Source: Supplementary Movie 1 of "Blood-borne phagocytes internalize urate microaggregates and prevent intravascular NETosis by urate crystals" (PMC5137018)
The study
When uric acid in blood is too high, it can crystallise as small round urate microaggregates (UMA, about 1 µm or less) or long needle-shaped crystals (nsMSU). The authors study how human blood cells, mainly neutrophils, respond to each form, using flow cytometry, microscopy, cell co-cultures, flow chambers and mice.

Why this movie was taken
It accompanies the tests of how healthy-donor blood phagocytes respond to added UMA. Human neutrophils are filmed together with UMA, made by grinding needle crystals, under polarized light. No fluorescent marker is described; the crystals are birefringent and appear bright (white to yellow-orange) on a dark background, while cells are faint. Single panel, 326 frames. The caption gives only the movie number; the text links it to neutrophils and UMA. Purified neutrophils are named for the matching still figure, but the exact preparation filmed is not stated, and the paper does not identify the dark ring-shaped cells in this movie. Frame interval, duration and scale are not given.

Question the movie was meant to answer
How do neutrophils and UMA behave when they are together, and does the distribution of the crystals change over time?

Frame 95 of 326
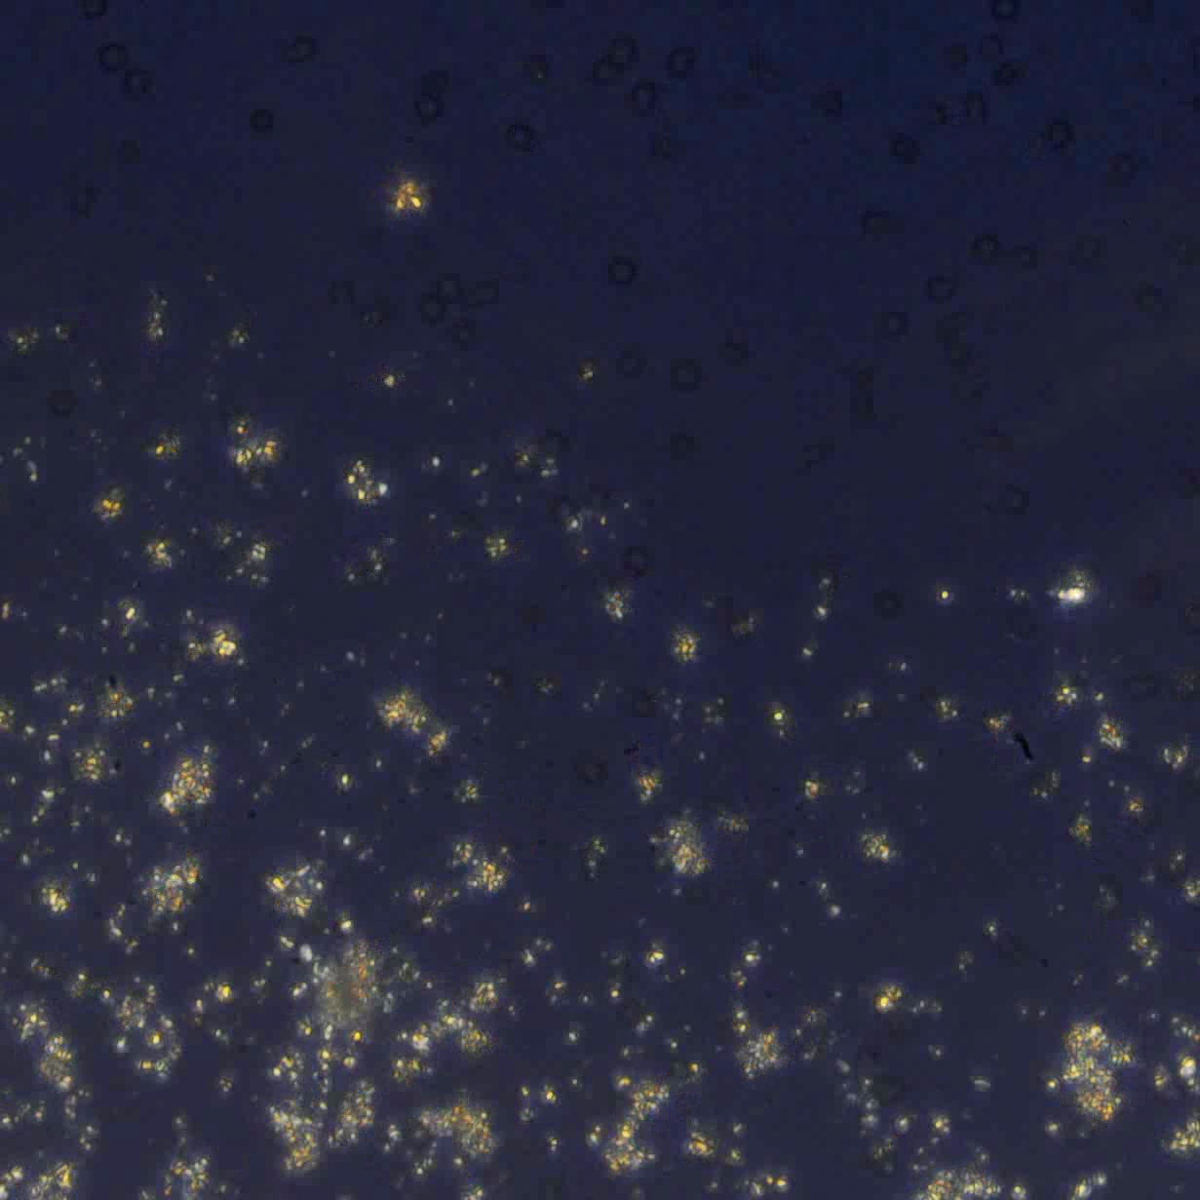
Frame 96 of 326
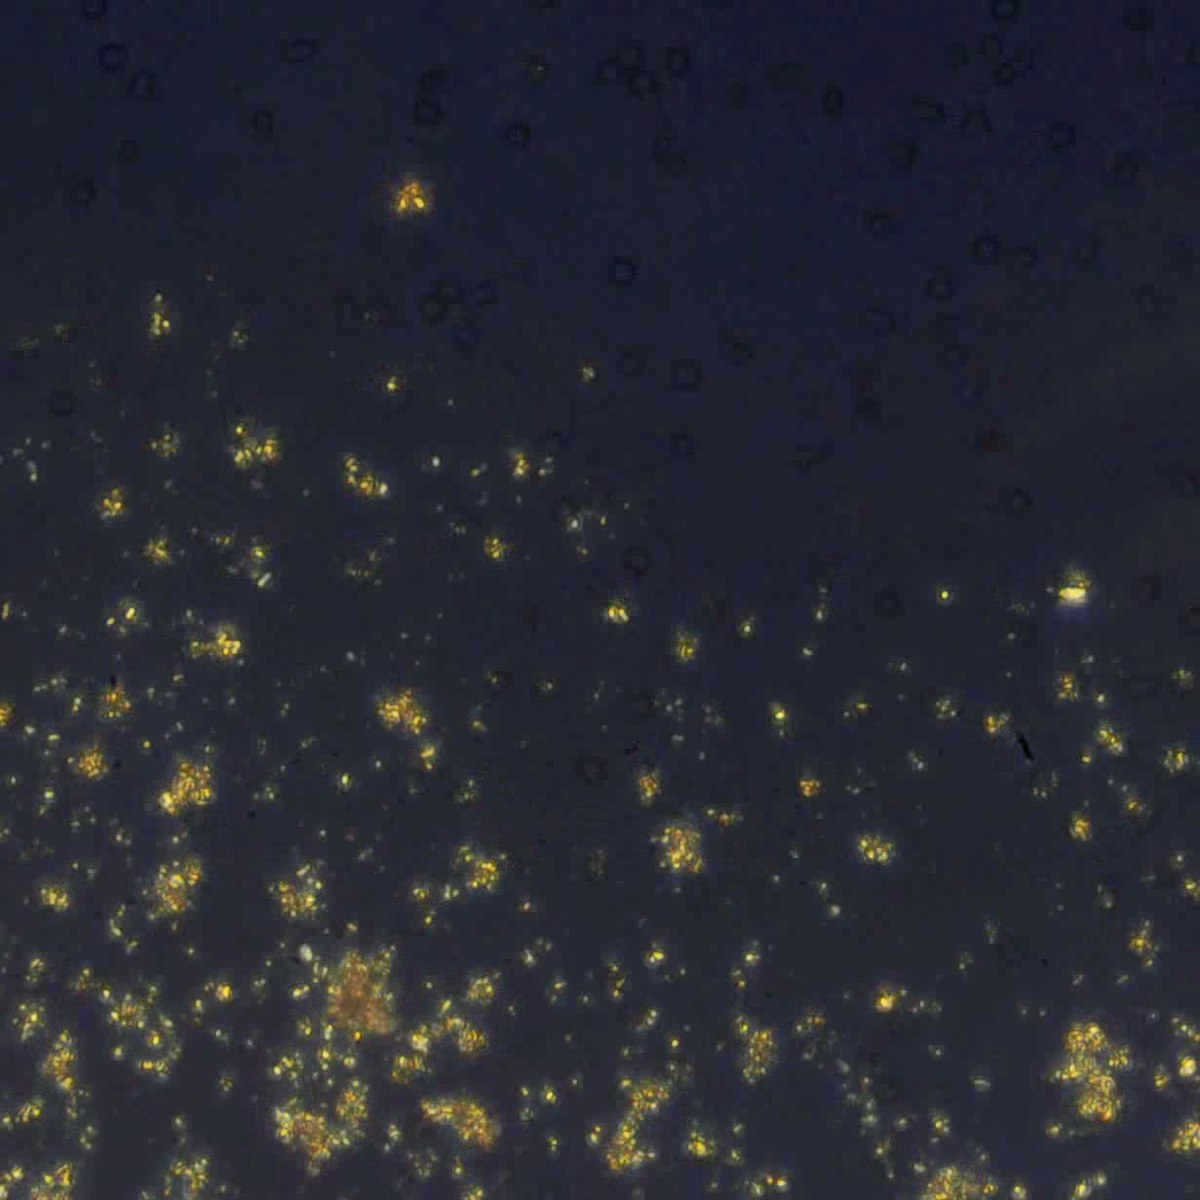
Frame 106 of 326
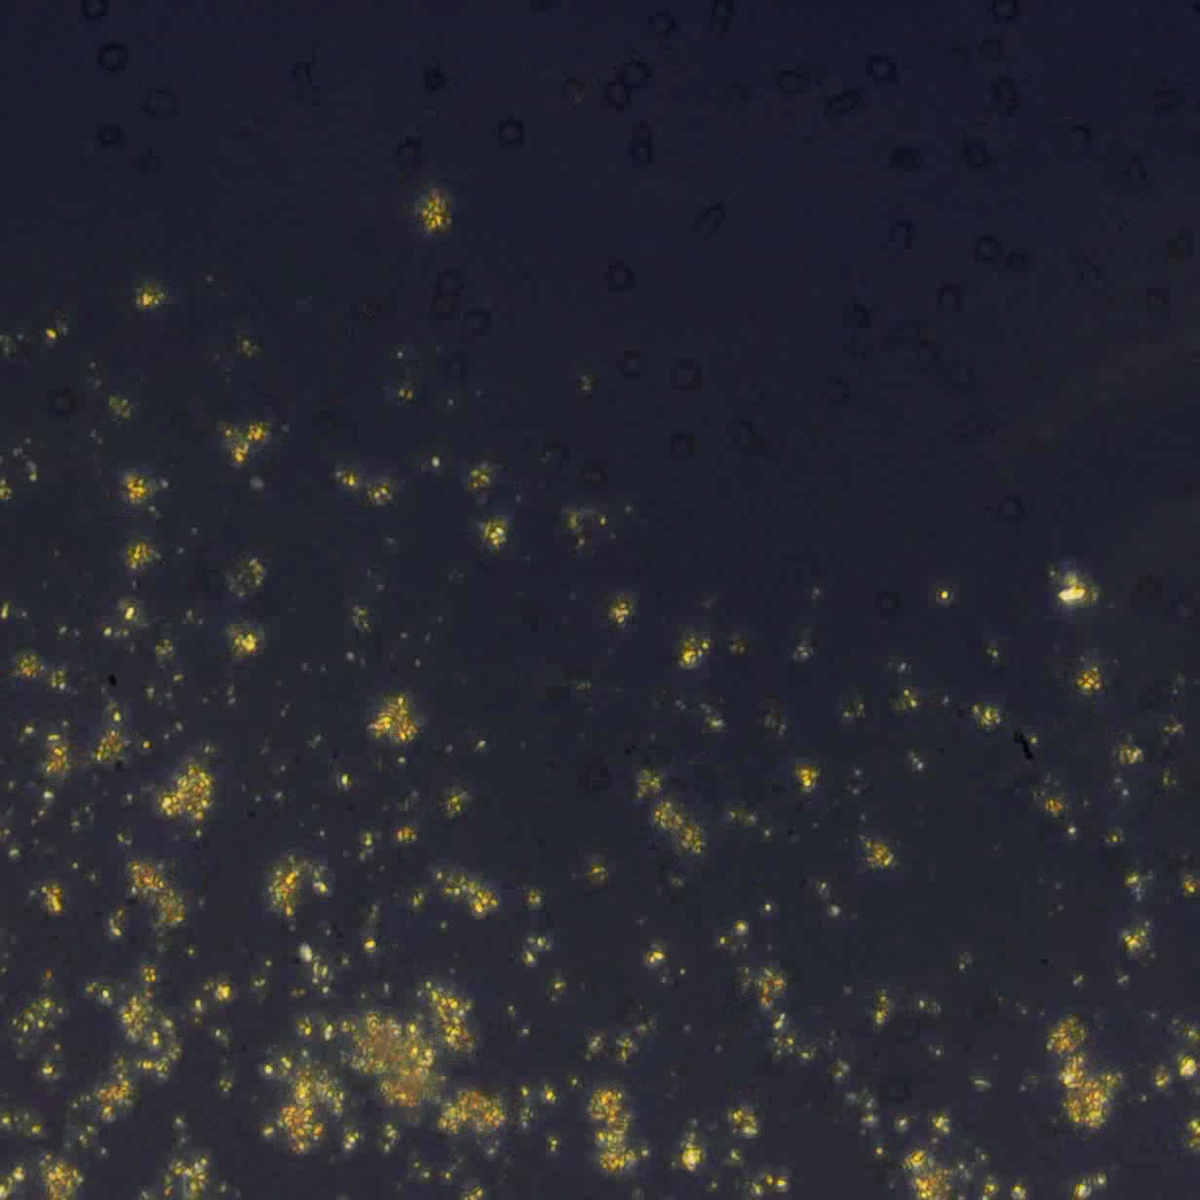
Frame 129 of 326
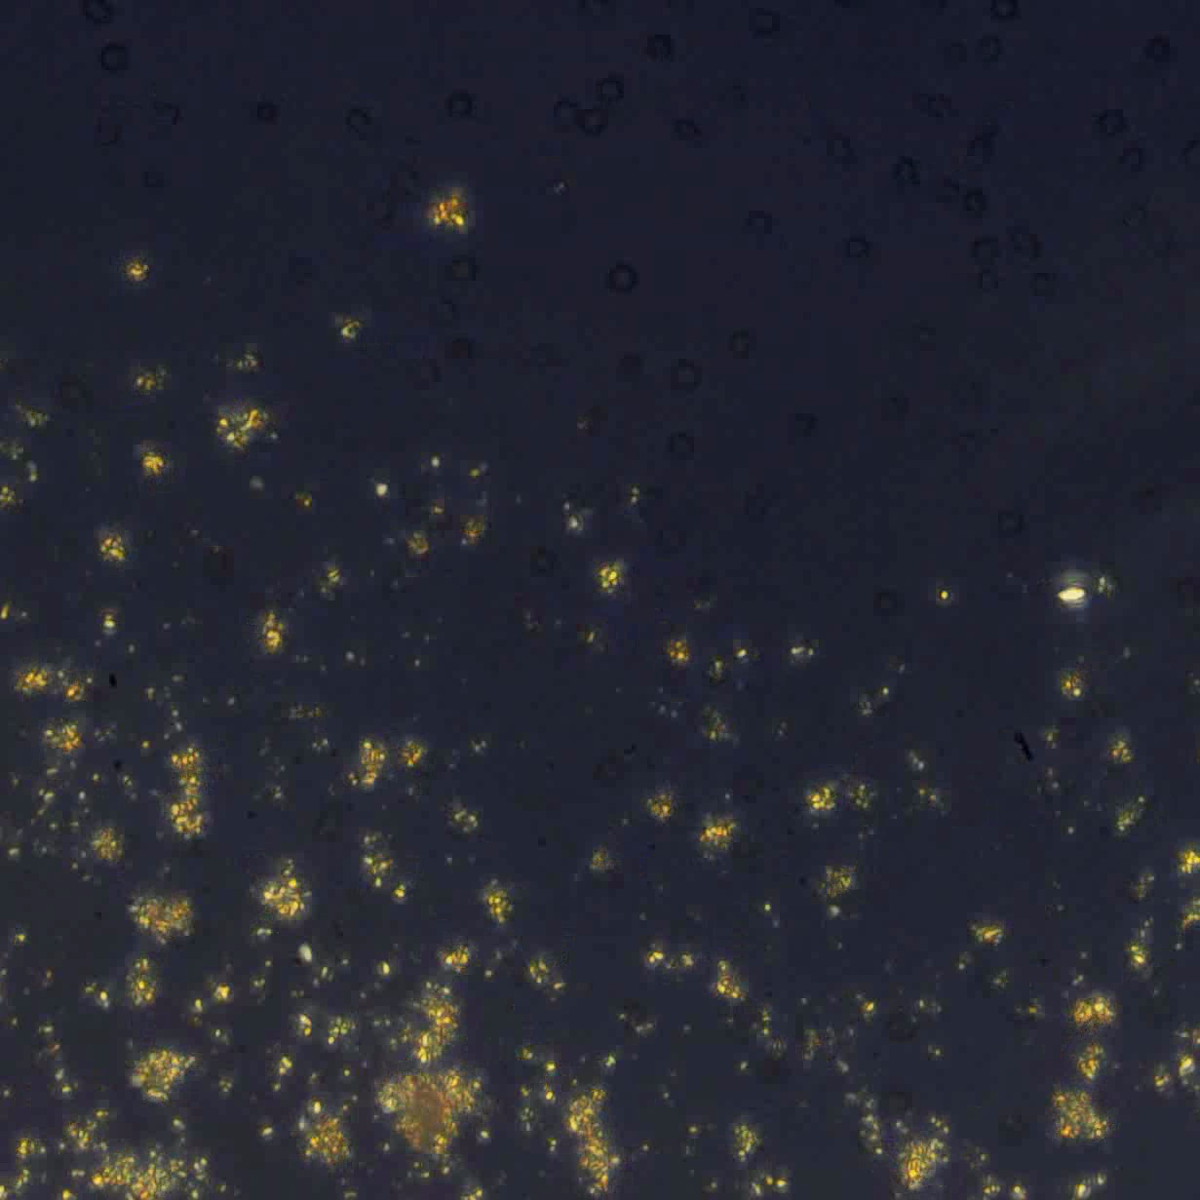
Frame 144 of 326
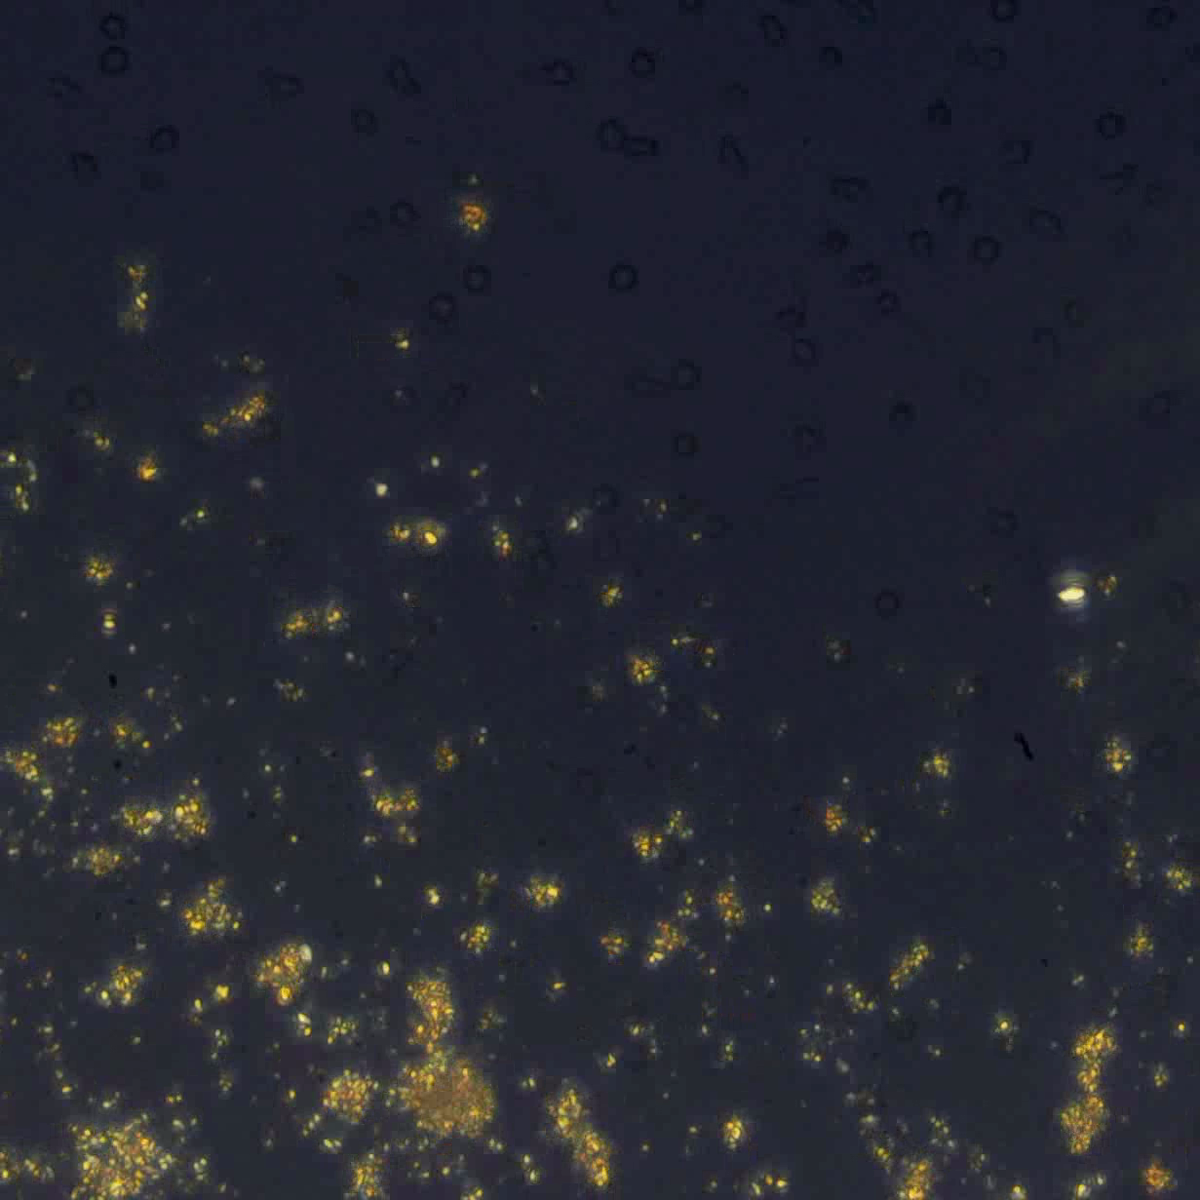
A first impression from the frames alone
A hazy-cored mass forms abruptly and persists, like a small phagocyte swarm built around urate. The patch is loose or slanted until frame 88. By 93-96 it has a blurred, brownish core with sharp grains around it, and this core lasts to the end through many changes of outline. Inference: several cells may have piled up with urate, perhaps held together by extracellular DNA, so the core lies above the focal plane or scatters light. Simple grain stacking is the plain alternative. Neutrophil swarming and DNA-bound urate aggregates are known from other work, but neither is shown here.

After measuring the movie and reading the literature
Crystal-laden clusters join into one hazy clump
In one movie, moving clusters of urate grains, probably crystal-filled neutrophils, join into a single clump whose centre turns blurred and dim, but no measurable gathering of neighbours towards it was found, and what makes the centre hazy is untested.

A hazy-cored mass does form from the densest patch and lasts to the end, but this is one mass in one movie, without cell or DNA stain, depth, time scale or cell-free control. Those tests of a swarm or of DNA glue cannot be run here.

The mass did not arise abruptly. By frames 62-76 the patch was already a compact bar, which swung, joined a second cluster at 82-83 and became rounder near 96-98. Core contrast fell stepwise, from 0.21 (70-75) to 0.16 (83-88) and 0.13 (93-96). Core brightness dropped most sharply at about 93. Fixed debris and the rest of the field kept their focus. Later the core fluctuated: 50 of 64 sampled frames were hazier than nearly all other big clusters, 14 were not.

A clump of neutrophils loaded with urate is the likeliest builder. The matching still shows grain packets inside such cells (Fig. 2b). Of 251 tracked clusters, 195 moved more than 6 px in ten frames, while 80 of 113 matched loose grains hardly moved; close neighbours moved in unrelated directions. By eye, the mass kept material from four joins, while two neighbours touched it and came apart. That these units are neutrophils, and that they adhere, is inferred.

The cause of the haze is open. Other clusters also lose contrast as they widen (121 linked clusters, rho -0.82), which suits overlapping and defocused grains. But they grow brighter with size, whereas the mass is dimmer and hazier than others of similar width. Simulated blur keeps brightness and simulated stacking raises it. Cell bodies, scattering or grains outside the focal layer could dim the core; compression may add to it. Only two other clusters were as large, so the comparison is thin.

No significant attraction of neighbours was found: +1.65 +/- 2.1 and +1.25 +/- 2.9 px per ten frames in two distance bands, within dummy-centre ranges. A pooled value without drift correction leaned inward, +3.25 +/- 2.22. Weak attraction, or that of crystal-free cells, would be missed.

The paper cites the movie for uptake only. All eight figures were opened; Fig. 6 reports UMA-leukocyte aggregates with DNA under flow, and no such aggregates of cell-free UMA when static. Swarms and crystal-NET aggregates are known. What remains new is a live view of UMA-bearing clusters joining into one hazy clump: a modest example of a known kind, unreplicated because Movie 2 has no cells.

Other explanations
(1) Swarm with relayed attraction, about 10%. For: persistent clump, 4 retained joins. Against: radial movement towards the mass +1.65 +/- 2.1 (60-150 px, 34 tracks) and +1.25 +/- 2.9 (150-250 px, 46 tracks) px/10 frames, inside the dummy-centre ranges. A pooled test without drift correction gave +3.25 +/- 2.22, 68 tracks, about 1.5 SEM inward: not significant but in the direction of a swarm. Biases below about 5 px/10 frames would be missed, and crystal-free cells were not tracked.
(2) Clump held by extracellular DNA, about 12%. For: UMA-leukocyte aggregates under flow contain DNA (Fig. 6b); unexplained core dimming leaves room for non-crystal material. Against: little DNA release to UMA in static culture (Fig. 4c); no DNA dye here. May coexist with the main account.
(3) Macrophage or monocyte-derived giant body with engulfed UMA cells, about 5%: Fig. 3c shows macrophages taking up UMA neutrophils, but macrophages were not stated to be in this preparation.
(4) Cell-free stacking, about 10%. For: cell-free UMA aggregates under flow (Fig. 6a). Against: none in its static panel; clusters move independently while most loose grains stay. No cell-free control of this movie exists.
(5) Focus, polariser or splice artefact alone, about 3%: rejected by debris and field controls.

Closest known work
Nearest: PMC5137018 (source, opened): UMA-leukocyte aggregates with DNA under flow. Left as new: only a live view, in one movie, of UMA-bearing clusters joining and of a dim hazy core; no new mechanism.
PMC8152805 (opened, passages): in vitro neutrophil swarming on bioparticle clusters, with radial migration and swarm growth; directed recruitment was not detected here.
PMC6043642 (opened, passages): review, aggNETs at high neutrophil density with crystals; no live UMA clump.
PMC3517988 (opened, abstract-level passage only): needle MSU, NETs and NET-crystal aggregates.
PMC6176021 (opened, passages): iron oxide agglomerates and NET co-aggregates.
PMC7184738 (abstract only): swarms on Candida.

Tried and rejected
Sole artefact at 93. Abrupt onset (stepwise). Neighbour attraction (not significant; pooled value leans inward). Thickness/defocus as the full cause (brightness goes the wrong way). Additive stacking. Irreversible fusion as the rule (2 neighbours left again). Threshold area as growth measure (merges touching neighbours); a check integrated light also fell to 216k at 93 from 384-507k at 91-92, through segmentation and dimming, so no growth curve is claimed. Wrong debris crop in a check, redone in 28. A check printed nothing, redone in 13. Ring-cell radius too scattered for scale. A check's rho -0.39 used repeated frames; replaced by linked clusters in a check.

